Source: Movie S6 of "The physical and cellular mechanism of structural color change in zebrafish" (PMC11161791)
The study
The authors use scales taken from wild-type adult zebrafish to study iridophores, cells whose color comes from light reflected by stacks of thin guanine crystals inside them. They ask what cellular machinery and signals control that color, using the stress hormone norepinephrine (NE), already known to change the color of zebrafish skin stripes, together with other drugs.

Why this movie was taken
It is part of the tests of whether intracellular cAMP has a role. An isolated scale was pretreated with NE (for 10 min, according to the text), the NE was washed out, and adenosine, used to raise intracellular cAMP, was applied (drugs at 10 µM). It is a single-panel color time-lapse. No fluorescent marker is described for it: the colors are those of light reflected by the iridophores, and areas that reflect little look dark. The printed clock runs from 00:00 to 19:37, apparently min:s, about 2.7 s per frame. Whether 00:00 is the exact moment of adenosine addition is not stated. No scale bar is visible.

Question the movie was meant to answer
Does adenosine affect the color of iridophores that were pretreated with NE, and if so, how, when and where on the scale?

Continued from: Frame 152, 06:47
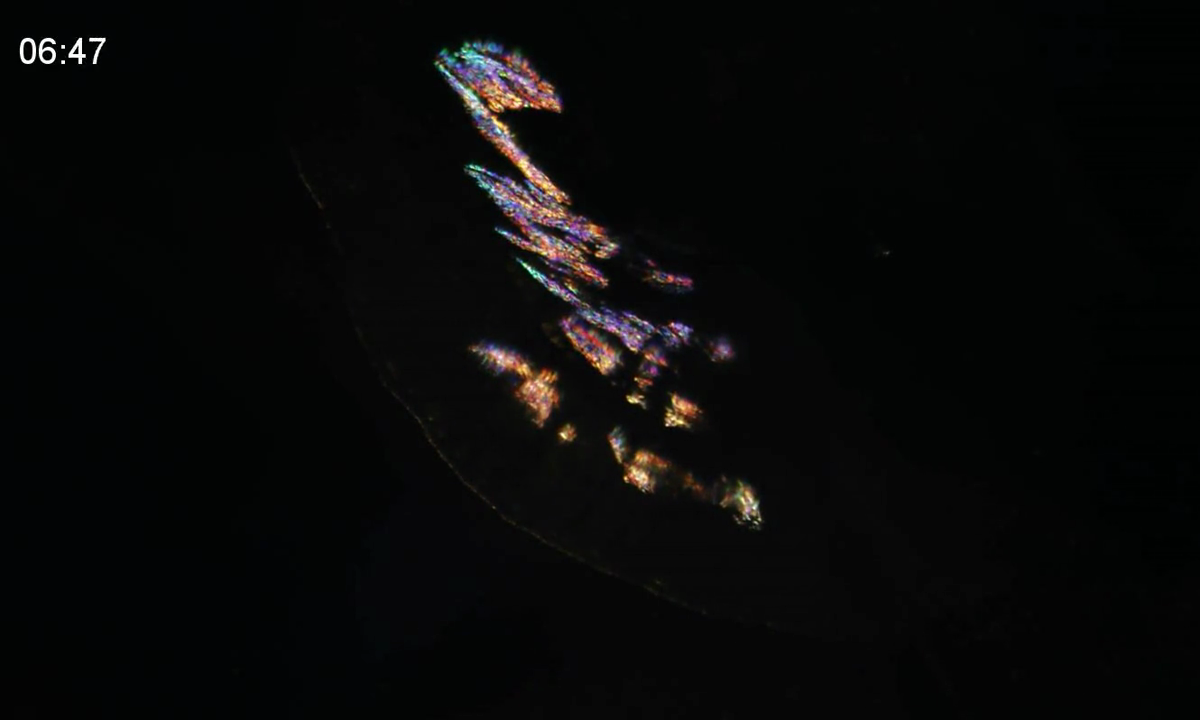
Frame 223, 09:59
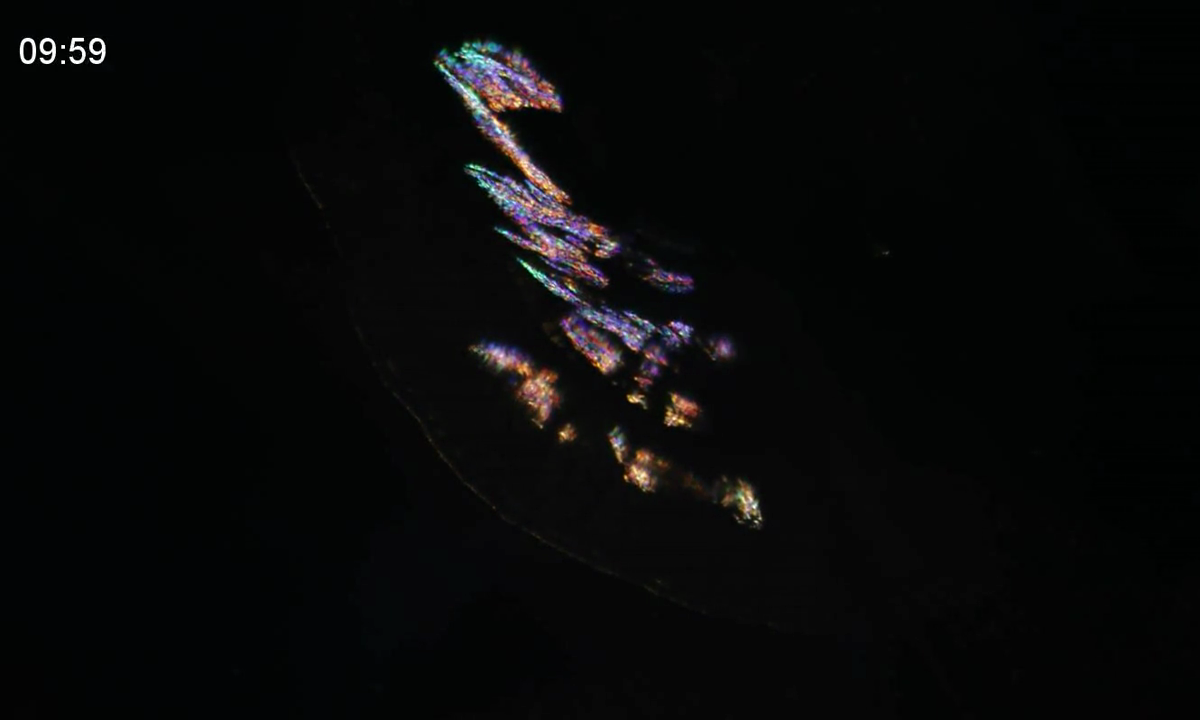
The iridophores are still leaving the NE-shifted state, but more slowly: these three minutes changed less than the preceding intervals. Violet and blue have advanced farther along the upper bands at the expense of orange, the middle strand is bluer, and the cyan-green at its tip is stronger. The nearby patch keeps a red core while its margins turn violet, so stacks within one patch are still at different stages.

The slowing probably means the leading stacks are nearing a new resting geometry, though lagging ones are still on their way. The band ends away from the scale edge remain orange. Of the edge islands, the nearest has a bluer tip and a body just passing from red toward pink, while the outermost end has not changed.

Some stacks come into view as others leave it. A small orange patch beside the bands is now violet-blue and reflects over about three times the area it did at 00:24, while the strip linking the outer islands is nearly dark. Stacks probably rotate into or out of the angles the camera collects.

Patches have passed from yellow through red and violet to blue, with green appearing late. A single reflection peak sliding shorter should cross green before blue, so several reflection bands, or mixtures of differently arranged stacks, probably contribute. The course fits cAMP-driven reversal, but recovery from NE washout is not excluded.

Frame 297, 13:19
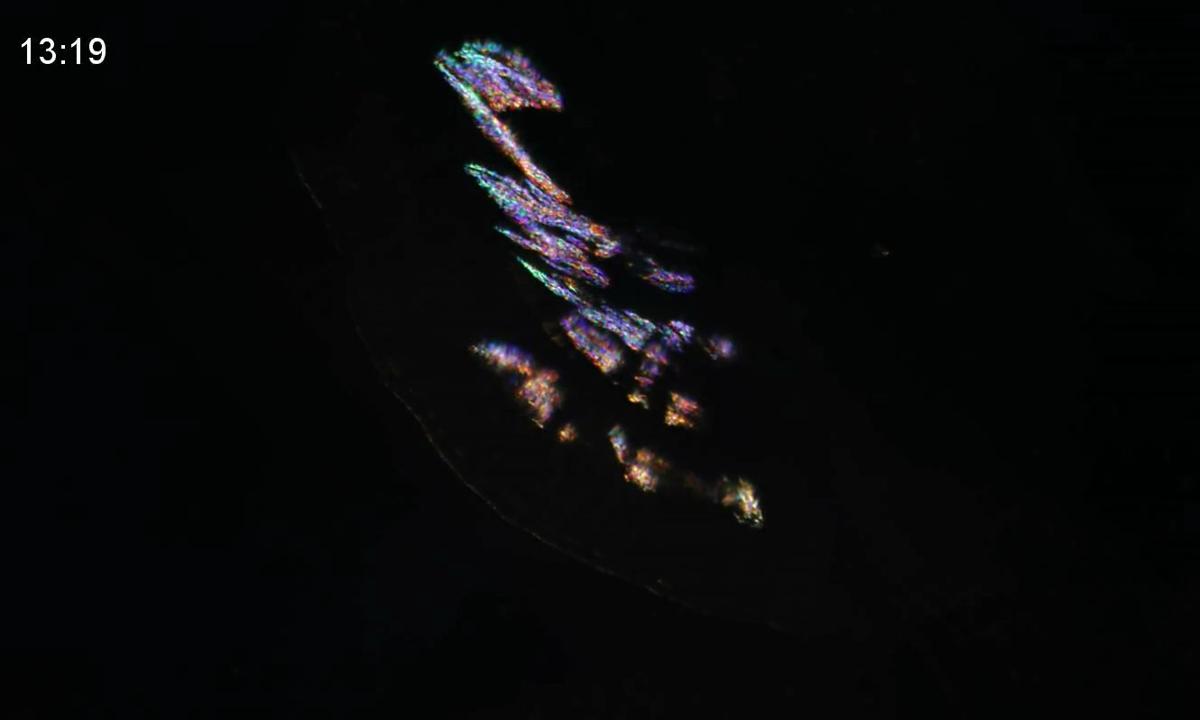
The iridophores are still shifting away from the NE state, but the change over these three minutes is small. In the bands, violet and blue have gained on orange, most of all at the lagging end of the uppermost patch, and the cyan-green at the tips reaches slightly farther back. The small patch below the middle strand has lost much of its red core to violet, so its lagging stacks are catching up with its margins. The nearest edge island is bluer at its tip and pinker in its body.

The slowing fits stacks approaching a resting geometry, perhaps as cAMP and motor-driven tilt reach a new balance. The band ends away from the scale edge remain orange, so the gradient may partly reflect different endpoints, not just delay.

Among the outer islands one end is bluish and the linking strip is nearly dark, so stacks there do respond, yet the outermost end still looks yellow-white. In zebrafish, only stripe iridophores with ordered stacks shift strongly with NE, while interstripe ones with disordered stacks barely change (PMC7738553). The unchanging end could be cells of that kind, though fewer receptors or viewing angle could also explain it.

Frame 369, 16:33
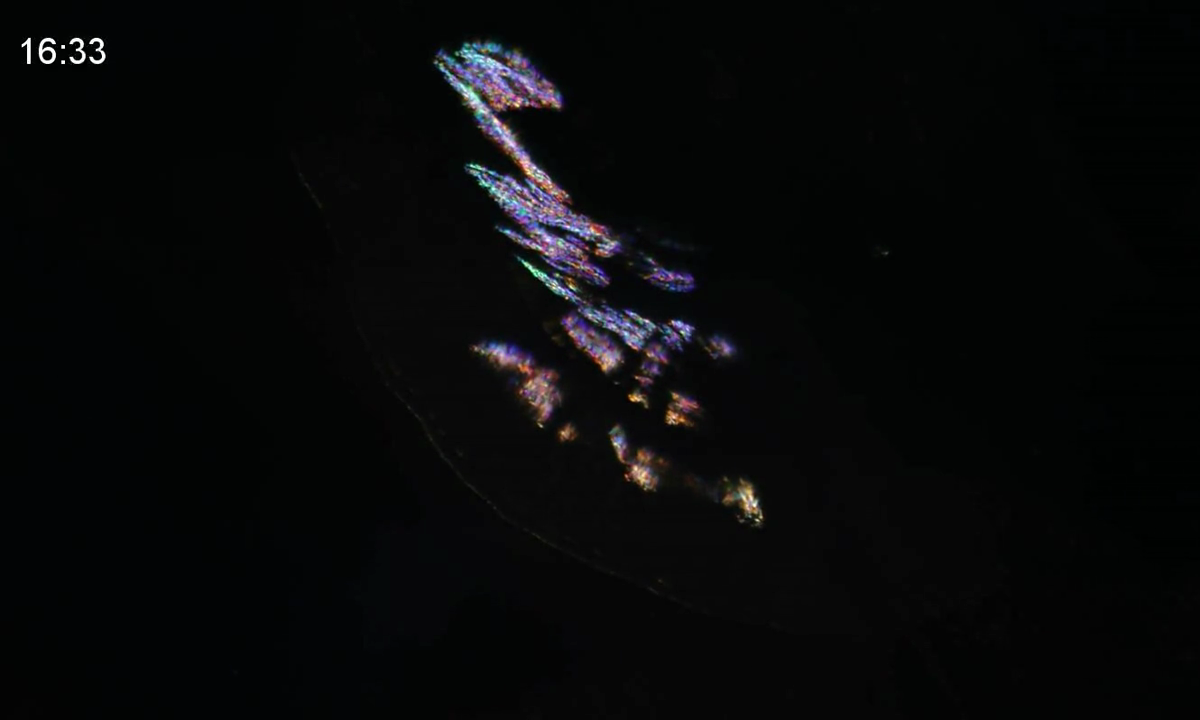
The iridophores have nearly settled: over these three minutes the crystal stacks moved only slightly farther from the NE state. Violet has replaced a little more orange along the lower margin of the uppermost patch and in the lower half of the long thin band, so the remaining change comes mostly from stacks that were lagging. The middle strand's tip keeps its cyan-green, as expected if its stacks have reached a resting geometry, but the tip of the uppermost patch has slipped a little from cyan-green back toward blue, so even some leading stacks are still adjusting.

The warm remnants at the band ends away from the scale edge are still shrinking, so at least part of the gradient I attributed to different endpoints is still delay. The bodies of the edge islands are still turning pinker, too, and the outer islands have dimmed. Only their outermost end is unchanged after more than 16 minutes, which makes a simple lag less likely there, though its geometry or viewing angle could hide a response.

A plateau fits crystal tilt reaching a new balance under raised cAMP, but passive recovery after washout could also level off this way.

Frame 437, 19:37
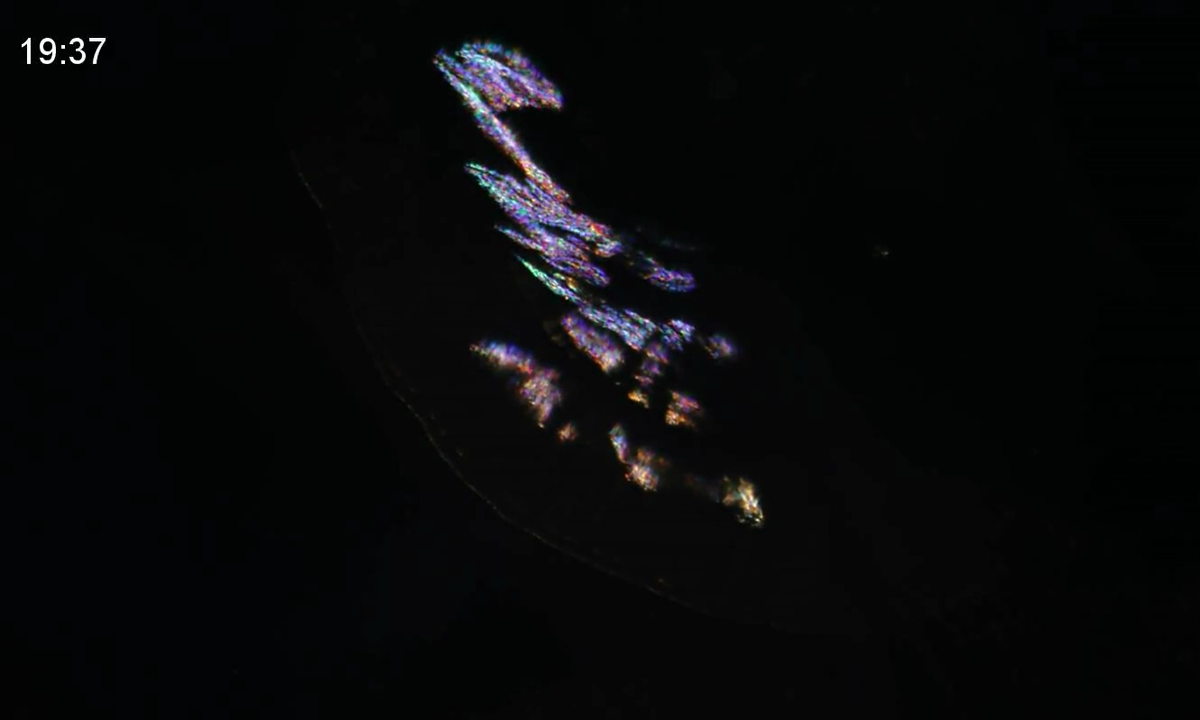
The iridophores have essentially settled, with their stacks changing less over these three minutes than in any earlier interval of this length. The thin upper band and the uppermost patch have traded a trace more orange for violet, and the body of the nearest edge island is slightly more violet, so a few lagging stacks are still creeping along. The middle strand's tip holds its cyan-green, while the tip of the uppermost patch continues to slip slightly back toward blue.

Red-orange spots persist at the band ends away from the scale edge, and the outermost island end is as yellow-white as at the start. Differing endpoints therefore probably contribute to the gradient alongside delay, whether from local signaling, crystal geometry, iridophore type or viewing angle.

Across the movie, most NE-pretreated iridophores went from yellow-orange through red to violet-blue within minutes while patch outlines nearly stayed put. That fits adenosine raising cAMP and reversing NE's crystal tilt, perhaps by shifting the balance of microtubule motors. The movie shows neither cAMP nor individual crystals, however, and only a washed scale without adenosine could exclude spontaneous recovery.

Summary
Zebrafish iridophores reflect light from stacked guanine crystals, so crystal spacing and tilt set the color. In other work, NE shifts stripe iridophores from about 450 to 570 nm (PMC7738553), and this study links the shift to microtubule- and dynein-dependent crystal tilting. Adenosine should oppose this by raising cAMP.

Nearly all patches began yellow to orange, the presumed NE state, and held it for about ten seconds. From about 14 seconds the band ends facing the scale's free edge began to redden, and by 00:24 the uppermost tip showed violet. By 03:33 the upper bands mixed orange, red, violet and blue. The average change was fastest between 03:33 and 06:47, slowed by 09:59, and had nearly stopped by 19:37, when most patches were violet-blue. Patches slid together by only a few percent of their length, away from the scale edge, so the stacks probably rearranged inside cells that stayed in place.

The edge-facing band ends led and reached cyan-green; the uppermost tip later slipped back a little toward blue. Opposite ends lagged. The nearest edge island's tip kept pace with those opposite ends, while its body lagged by minutes. In the outer islands one end turned bluish, a connecting strip nearly went dark, and the outermost end did not change.

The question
Partly answered. During the recording with adenosine, NE-pretreated iridophores shifted from yellow-orange through red and violet toward blue, with cyan-green at some tips. The shift was detectable within about 20 seconds and took minutes to complete. It was strongest in the upper bands and middle strand, led from the ends facing the scale edge, and was incomplete or absent in parts of the outer islands.

Yellow to red to blue reverses the blue, red, yellow order described for NE in this study's companion X-ray movie, which fits cAMP reversing the NE state. The movie does not prove that adenosine caused it: NE had been washed out, the addition time is unknown, the flat baseline lasts only about ten seconds, and there is neither an untreated washed scale nor a pre-NE reference. It also measures neither cAMP nor crystal tilt.

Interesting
1. The bands respond as a gradient, with ends facing the scale edge leading, yet islands still closer to that edge respond later, partly or not at all. Drug access alone therefore explains it poorly. Receptor density, crystal geometry, viewing angle or iridophore type could contribute; interstripe iridophores hardly respond to NE (PMC7738553). Applying forskolin, which bypasses adenosine receptors, while imaging a cAMP sensor and rotating the scale would help separate these.

2. Reflecting area changes in places. A small orange patch beside the bands becomes a violet-blue one about three times larger by 09:59, while an outer-island strip falls to about a fifth of its starting brightness. Stacks probably move into or out of the angles or wavelengths the camera detects, though focus could contribute. I am moderately sure. A membrane label with z-stacks and angle-resolved reflectance would test this.

3. Patches redden and the leading tips dim before they turn blue, and violet and blue precede cyan-green. A single visible peak sliding shorter would not do this. One reflection band may leave through red as another enters at violet, or differently arranged stacks may overlap; I am confident of the sequence, less of the explanation. Spectra from single stacks over time, compared with optical models using measured crystal spacing and tilt, would decide.

